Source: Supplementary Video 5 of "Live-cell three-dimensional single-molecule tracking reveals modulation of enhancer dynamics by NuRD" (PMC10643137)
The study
The authors track single molecules of the chromatin-remodelling complex NuRD in live mouse embryonic stem cells, to ask how it assembles, binds chromatin and affects enhancer movement. CHD4 is its remodelling ATPase subunit.

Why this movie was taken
It is one of three single-cell examples of the raw 20 ms data with localisations and tracks overlaid, cropped from a larger field. CHD4 carries a HaloTag at its C terminus, knocked into the endogenous gene, and is sparsely labelled with the dye JF549 (grey; 561 nm excitation). The genotype is presumably otherwise wild type; the caption does not say. The double-helix microscope records each molecule as two puncta: their midpoint gives x,y and their angle gives z, over a slice about 4 µm deep. Coloured lines are computed trajectories, one colour per trajectory, not motion classes. Single panel; no nuclear marker. 100 frames, 20 ms each; clock 0.00 to 1.98 s. Scale bar 2 µm.

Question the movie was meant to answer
How do individual CHD4 molecules behave over time in a live cell when imaged at 20 ms per frame?

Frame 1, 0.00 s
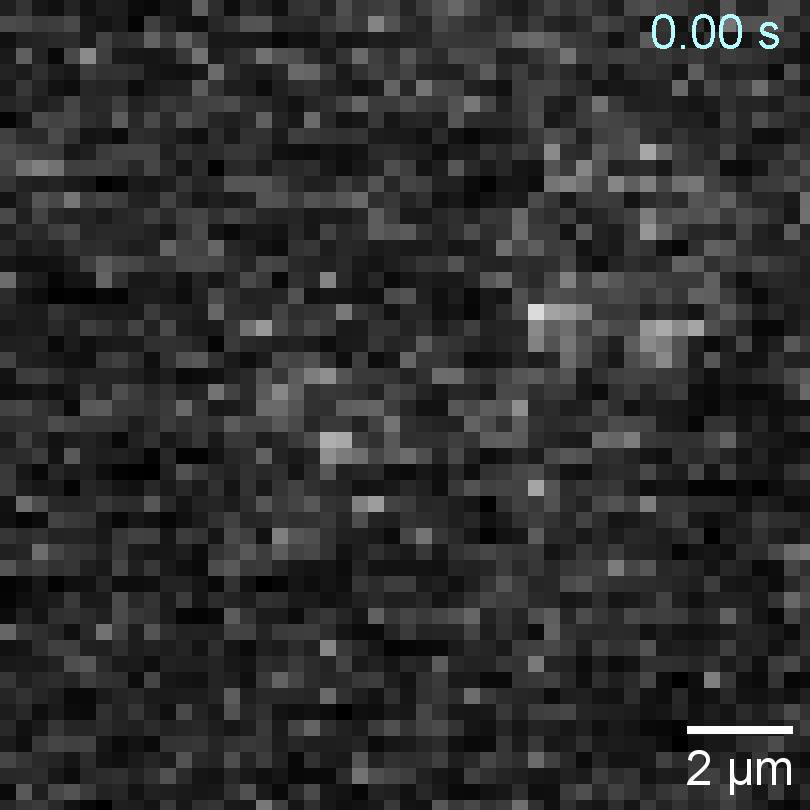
CHD4 is the ATPase motor of NuRD, the complex that couples nucleosome remodelling to histone deacetylation and tunes the activity of enhancers and promoters in embryonic stem cells. From other work, its deacetylase-containing core (HDAC1/2, MTA, RBBP) joins CHD4 through MBD3 and GATAD2 proteins. A CHD4 molecule, alone or within NuRD, is expected to alternate between diffusing through the nucleoplasm and binding chromatin, where it should move only as far as the chromatin fibre lets it. Because the endogenous protein is tagged, this cell should carry near-normal CHD4 levels, while sparse labelling reveals only a few copies. Exposures of 20 ms are short enough to follow some freely diffusing molecules as well as bound ones, so the size and persistence of their steps can separate the two states.

At the start, a few faint spots rise above the background, mainly in the upper right and centre-left of the crop. Two of them, about 2 µm apart, could be the paired images of one CHD4 molecule, but the signal is too weak to be sure. No trajectory is drawn yet, so whether any molecule is bound or diffusing is still unknown. The nuclear edge is also unmarked, and the many unlabelled CHD4 molecules are invisible.

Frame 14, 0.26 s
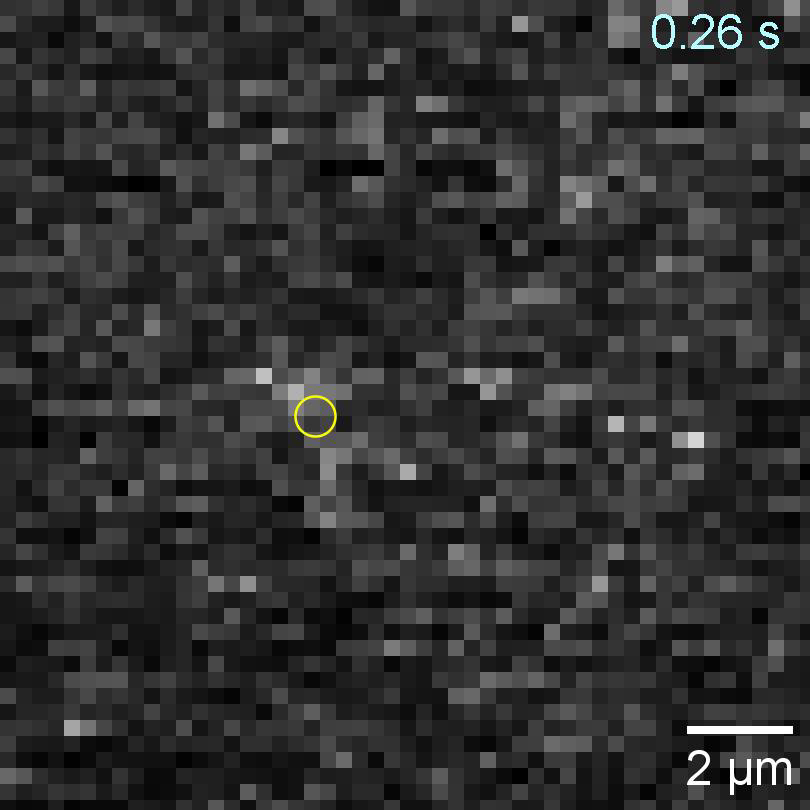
One CHD4 molecule near the centre-left is probably held on chromatin. It is localised at 0.18 s and again at 0.26 s, and the two positions differ by only about 0.1 µm, probably within localisation error for so weak a signal. A protein diffusing freely at about 1 µm²/s would typically travel over 0.5 µm in that time. Faint signal has lingered here since the start, which fits a bound molecule. However, detection is intermittent and no track links the two points, so slow diffusion or two molecules visiting the same place cannot be excluded.

The paired spots in the upper right stay in roughly the same place until about 0.12 s, which strengthens the suggestion that they are one CHD4 molecule, then are lost by 0.18 s. CHD4 may have let go of chromatin and diffused away, but dye bleaching or blinking would look the same, so this is not a measured residence time.

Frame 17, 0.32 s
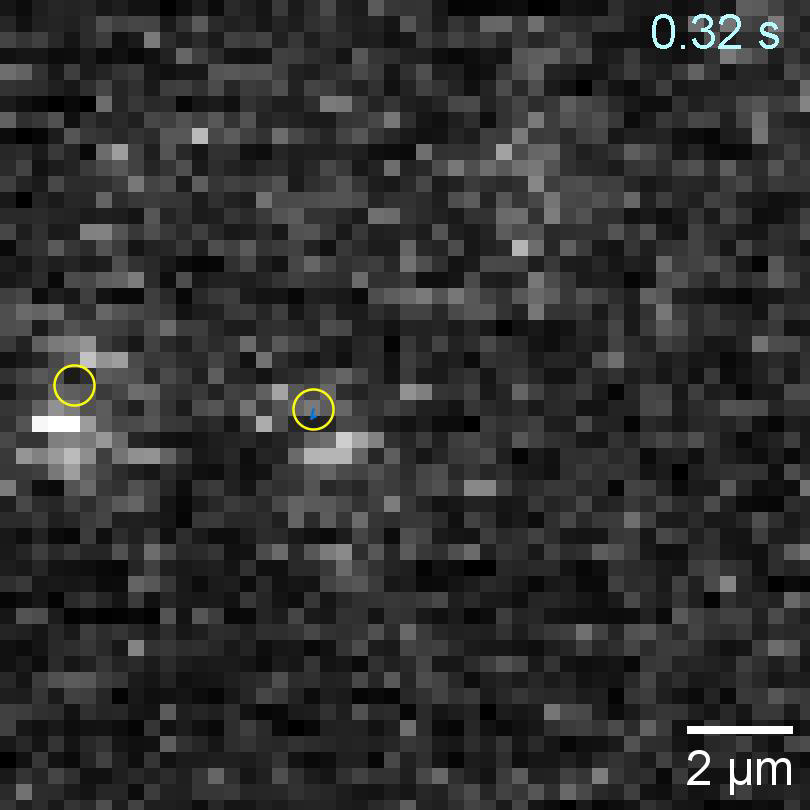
The central CHD4 molecule is now better supported as held on chromatin: the software links its localisations into one short track. Between 0.26 and 0.32 s its steps are only about 0.05–0.15 µm and its net shift about 0.15 µm, whereas free diffusion at 1 µm²/s would typically carry it about 0.5 µm. The largest step, in the last 20 ms, may be chromatin motion or just localisation error from the faint, uneven puncta. Slow or locally confined diffusion is still possible over so few frames, and the track cannot say whether this CHD4 is within NuRD.

A second CHD4 molecule appears to the left at 0.30 s and is localised at 0.32 s. Its paired puncta stay in roughly the same place across both exposures, so it is moving slowly enough to remain in focus. It may have diffused into the imaged slice and bound, but a dye returning from a dark state would look the same. With a single localisation, its binding state is undecided.

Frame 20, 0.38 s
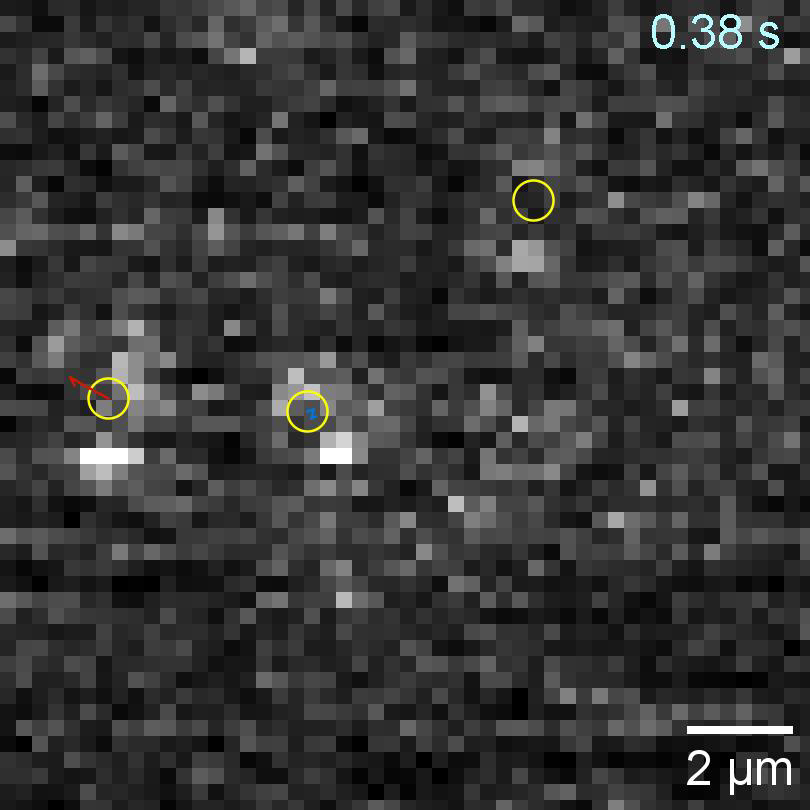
The left-hand CHD4 molecule is now probably diffusing rather than held on chromatin. It shifts about 0.7 µm between 0.32 and 0.38 s, and its paired puncta move with the track. Free diffusion at 1 µm²/s would typically give about 0.5 µm, so chromatin motion alone is unlikely to carry it this far. The drawn positions trail the image by one 20 ms exposure; matched that way they fit the puncta well, so the steps, which grow from about 0.2 to 0.3 and then 0.6 µm, are probably real. A molecule leaving a brief chromatin contact would speed up like this, but a random walk's steps vary as much, so release is not shown.

The central CHD4 molecule stays within about 0.1 µm over the same 60 ms. Its puncta persist even where no localisation is made, strengthening the case for binding and tying the earlier gaps to weak detection.

In the upper right, paired signal strengthens and is localised once at 0.38 s. If this is the molecule lost by 0.18 s, blinking or poor detection would explain that loss better than unbinding, but a newly arrived CHD4 is equally possible.

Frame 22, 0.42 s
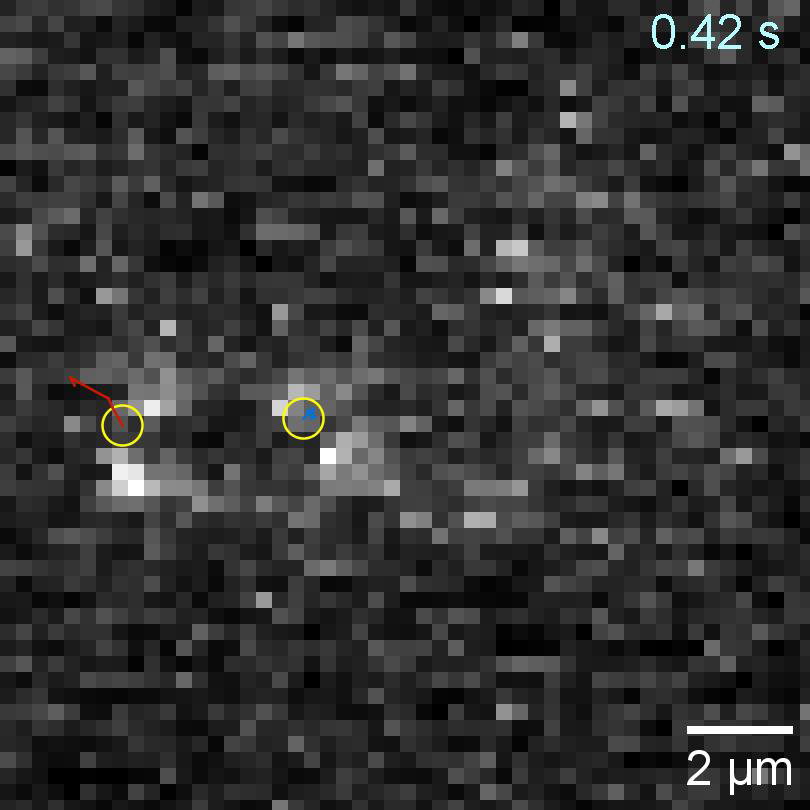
The left-hand CHD4 molecule keeps moving through the nucleus, which strengthens the reading that it is diffusing rather than held on chromatin. It travels another 0.6 µm in 40 ms, and both of its puncta shift the same way as the track. Its net displacement since 0.32 s is now about 1.2 µm, far more than chromatin motion would be expected to give in 100 ms. The two steps, about 0.2 and 0.4 µm, agree with the puncta once the 20 ms lag of the drawing is allowed for, and both are ordinary steps for a molecule diffusing at about 1 µm²/s, so neither marks a pause. The steady heading needs no directed transport, because a short random walk can look straight.

The central CHD4 molecule, in the same nucleus, still wanders within about 0.2 µm, now for 160 ms. That fits a chromatin-bound molecule carried by local fibre motion, blurred by localisation error.

The upper-right signal persists at 0.40 s but becomes too weak and scattered to localise by 0.42 s, so its state remains unknown.

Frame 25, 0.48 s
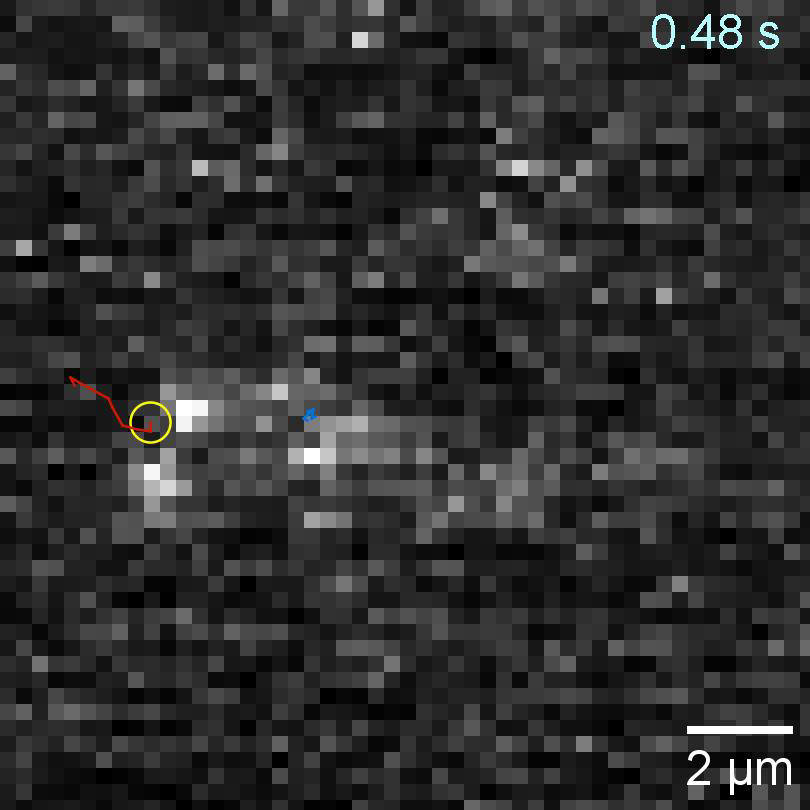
The left-hand CHD4 molecule is still exploring the nucleoplasm, moving another 0.5 µm or so in 60 ms, about what free diffusion at 1 µm²/s would give. Its paired puncta shift the same way, and its net displacement since 0.32 s now reaches about 1.6 µm. The drawn steps shorten from roughly 0.3 to 0.2 µm and the last one turns; the puncta make the same turn one exposure earlier, so the turn is probably real. Slowing or a brief encounter with chromatin could cause it, but these are ordinary diffusive step sizes, so capture is not shown.

The central CHD4 molecule remains within its 0.2 µm patch at 0.44 s, extending its apparent binding to about 180 ms. It is not localised at 0.46 or 0.48 s, but paired signal stays in place there, so poor detection is likelier than release.

The upper-right signal flickers without being localised, leaving its state unknown.

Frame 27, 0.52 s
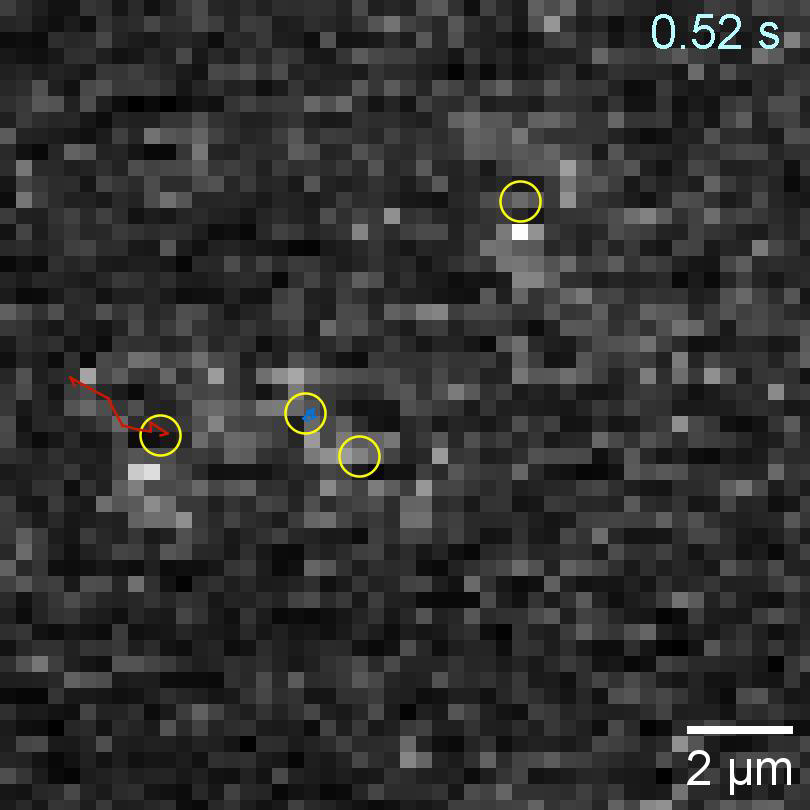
The left-hand CHD4 molecule slows after an unusually long run, perhaps meeting chromatin, but capture is not shown. By 0.50 s it has travelled about 2.1 µm from its 0.34 s position in 160 ms, where free diffusion at 1 µm²/s would typically give about 0.8 µm, so it was clearly unbound and possibly moving faster than that assumed rate. It steps about 0.4 µm by 0.50 s, then only about 0.1 µm partly back. Its net shift since 0.46 s is about 0.2 µm, less than the typical 0.5 µm, but a random walk often doubles back.

The central CHD4 molecule is localised again at 0.52 s, about 0.1 µm from its earlier patch. This supports poor detection rather than release during the gap and extends apparent binding to about 260 ms, assuming it is the same molecule.

The single localisation between these two at 0.50 s probably pairs one punctum from each. The one beside the central molecule at 0.52 s could be another CHD4 or a similar mispairing.

In the upper right, paired signal is localised at 0.52 s, only about 0.25 µm from its 0.38 s position. A slow or bound CHD4 would fit, but two positions 140 ms apart could also be this close by chance or come from different molecules.

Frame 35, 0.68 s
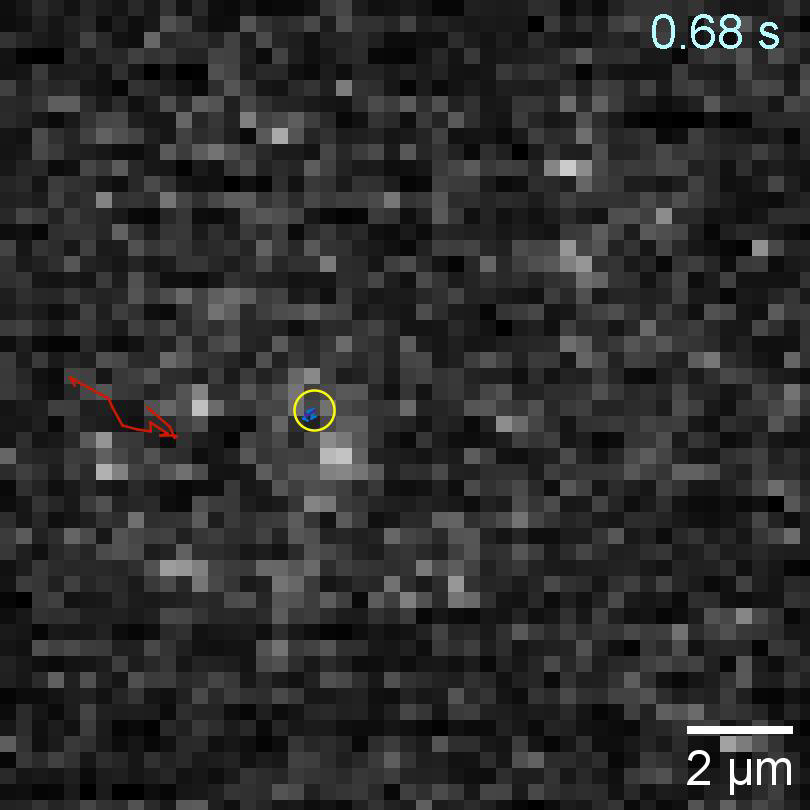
The left-hand CHD4 molecule lingers, then moves off again, as expected from a brief chromatin encounter, though slow or confined diffusion would look similar. From 0.50 to 0.60 s its localisations stay within roughly 0.3 µm, when free diffusion at 1 µm²/s would typically carry it about 0.6 µm; two successive steps, to 0.56 and 0.58 s, are under 0.1 µm. It is then localised at 0.64 s about 0.55 µm back along its path, a normal free-diffusion distance for 40 ms, and its puncta make a similar shift. The return to diffusion is therefore supported, but a free walk also contains slow stretches like this one, so binding is not shown. By 0.68 s the molecule is no longer tracked and its pair is faint; bleaching, blinking or loss of focus could each explain this.

The central CHD4 molecule is localised at 0.62, 0.64 and 0.68 s within about 0.2 µm of its old patch, and its puncta persist through the gaps. This strengthens the case for binding and extends it to about 420 ms, still a lower limit and assuming one molecule.

The upper-right signal now lies roughly 0.8 µm from its 0.52 s localisation, so that CHD4 may be mobile, but it is unlinked and could be a different molecule.

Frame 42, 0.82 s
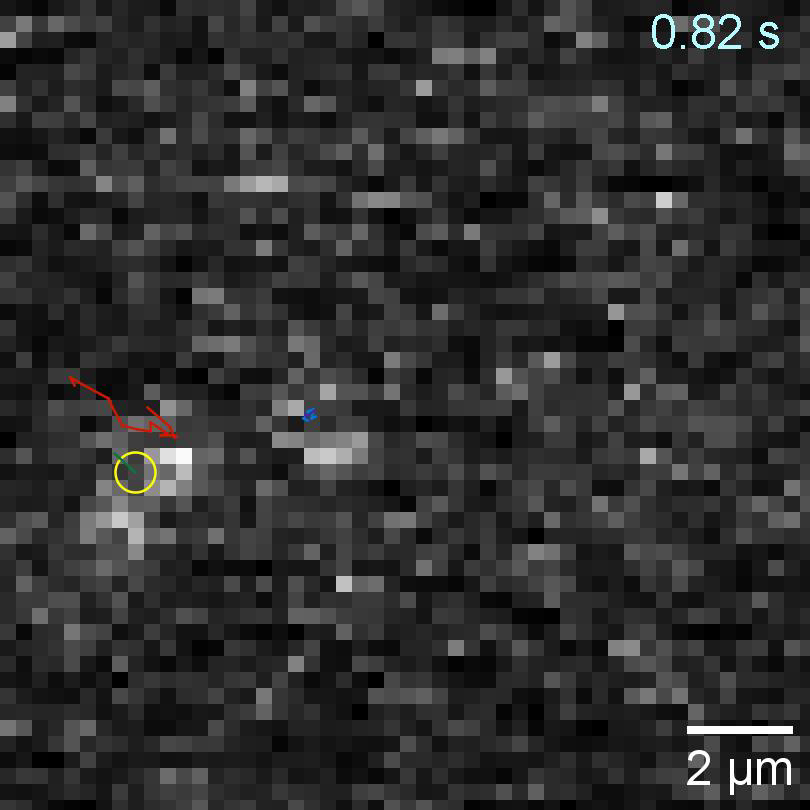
A mobile CHD4 molecule, probably the left-hand one detected again, is still exploring the nucleoplasm. Paired puncta near its old track at 0.68 and 0.72 s bridge the gap, so poor detection now explains the lost track better than bleaching. Both puncta then shift together, roughly 1 µm between 0.72 and 0.82 s, somewhat more than the 0.6 µm typical of free diffusion at 1 µm²/s and too far for chromatin motion alone. The new track, localised at 0.76 and 0.82 s, spans about 0.5 µm over 60 ms, an ordinary diffusive distance that the puncta match one exposure earlier. The pair also seems to turn, hinting at movement in depth. A newly arrived molecule remains possible.

The central CHD4 molecule is localised at 0.78 s within about 0.2 µm of its old patch, and signal persists there at 0.82 s. Apparent binding now reaches about 520 ms, again assuming one molecule.

The upper-right signal becomes scattered and unlocalised, so its mobility stays unresolved.

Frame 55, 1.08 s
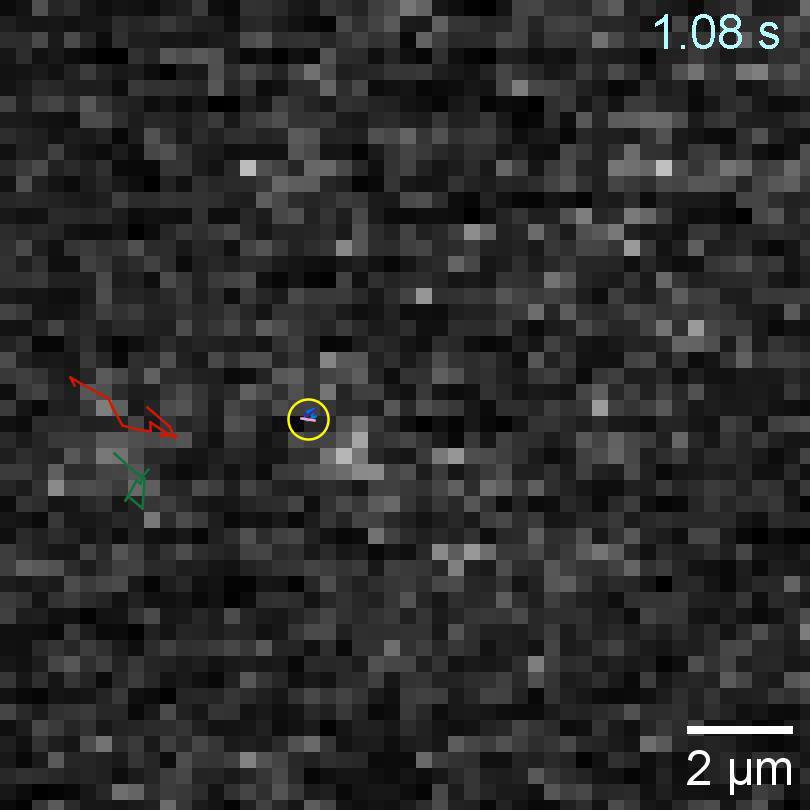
The CHD4 molecule on the left has stopped exploring widely, and may be meeting chromatin again or diffusing within a confined region. Its track zigzags over about 0.7 µm but ends at 0.98 s only about 0.25 µm from its 0.82 s position, whereas free diffusion at 1 µm²/s would typically carry it about 0.8 µm. The zigzag, with steps up to about 0.6 µm, looks like diffusion until 0.92 s; the last three steps are only 0.1–0.2 µm. A random walk can also slow and return by chance, so binding is not shown. Signal weakens from 1.00 s and is barely visible by 1.08 s; bleaching, blinking, unbinding or loss of focus could each explain this.

The central CHD4 molecule is localised in its old patch at 0.94, 0.98 and 1.08 s, extending apparent binding to about 0.9 s, if it is one molecule. The second short track, about 0.25 µm long, lies over the first, so the break between them probably reflects missed detections rather than release. The localisation about 0.6 µm away at 0.96 s is probably a mispairing with stray signal, because the molecule's own pair stays in place.

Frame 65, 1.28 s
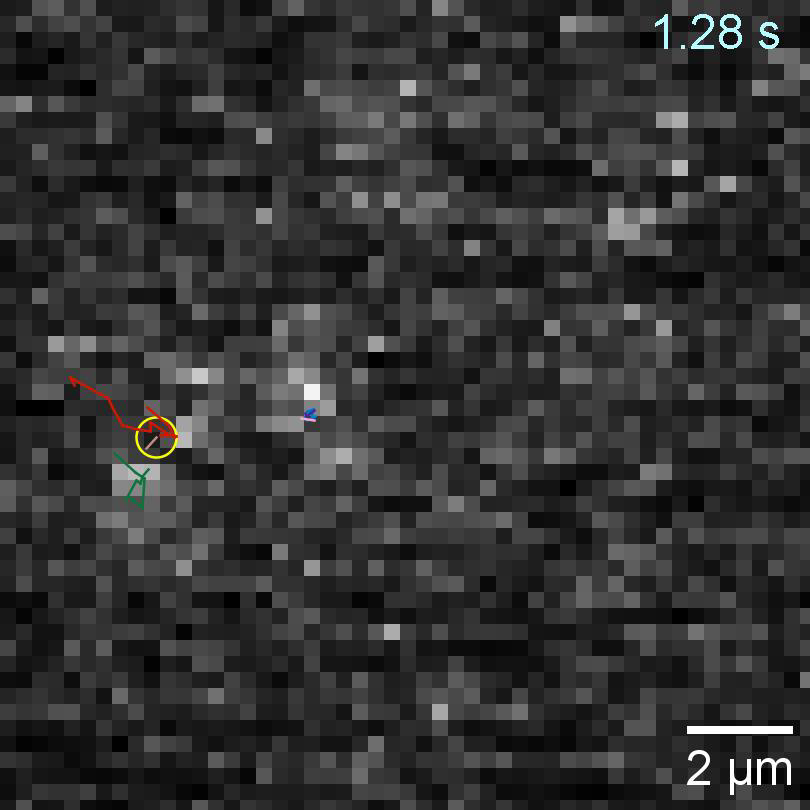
The CHD4 molecule on the left is probably still in the same small region of the nucleus, so permanent bleaching is now an unlikely reason for its earlier fading. Its pair returns at 1.14 s, weakens, then returns again from 1.24 s, giving localisations at 1.16, 1.26 and 1.28 s. By 1.26 s it lies only about 0.4 µm from the previous track's end, and the 1.16 and 1.26 s positions differ by about 0.15 µm. Over that 0.28 s gap, free diffusion at 1 µm²/s would typically carry it about 1.1 µm, so confined motion or repeated brief chromatin contacts would fit. However, a free walk returns this close often enough to be no surprise, its new track has only one step of about 0.3 µm, an ordinary free-diffusion step over 20 ms, and a different CHD4 could have arrived, so its current state is undecided.

The central CHD4 molecule is not localised in this interval, but its paired puncta flank the old patch throughout, faintest around 1.16–1.20 s. This favours continued binding with poor detection over release, without adding a localised position.

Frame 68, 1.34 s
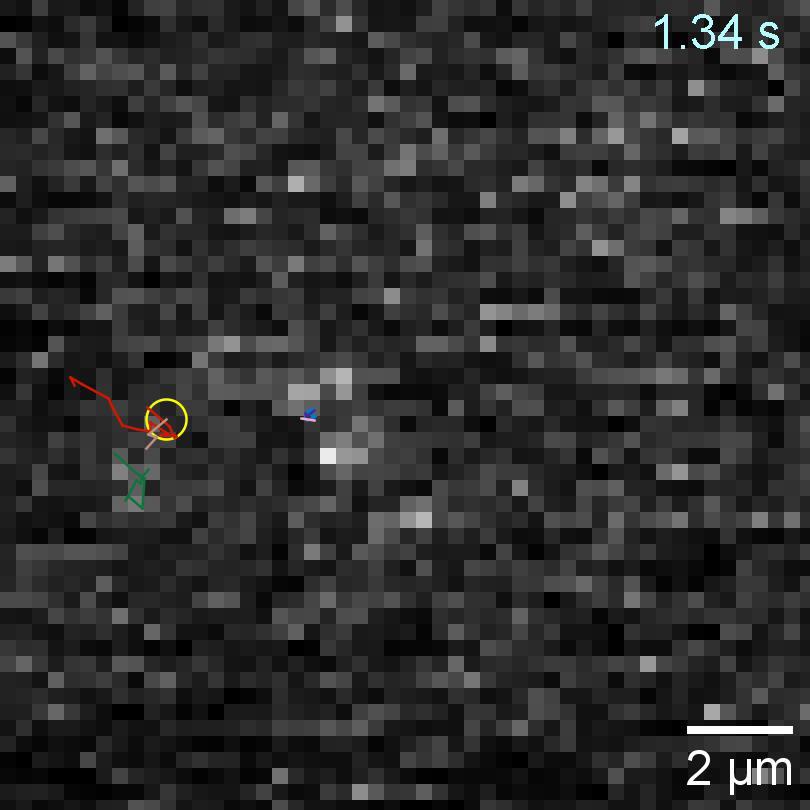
The central CHD4 molecule is still probably held on chromatin. It is localised at 1.30 s within about 0.1 µm of its old patch, supporting poor detection rather than release during the recent gap. Its paired puncta still flank that patch at 1.34 s, although no localisation is made there. Apparent binding now reaches about 1.1 s if this is one molecule, an interval long enough to suggest more than a fleeting collision, but still only a lower limit.

The CHD4 molecule on the left moves little at first, consistent with confinement or a brief chromatin contact: it is localised only about 0.2 µm apart at 1.28 and 1.32 s, with paired puncta persisting between them. It then steps about 0.45 µm by 1.34 s. The puncta have faded in that frame, but the drawn point belongs to the bright pair one exposure earlier, which shows a similar shift, so the step is probably real. Its net shift, about 0.4 µm in 60 ms, fits free diffusion, leaving its state undecided.

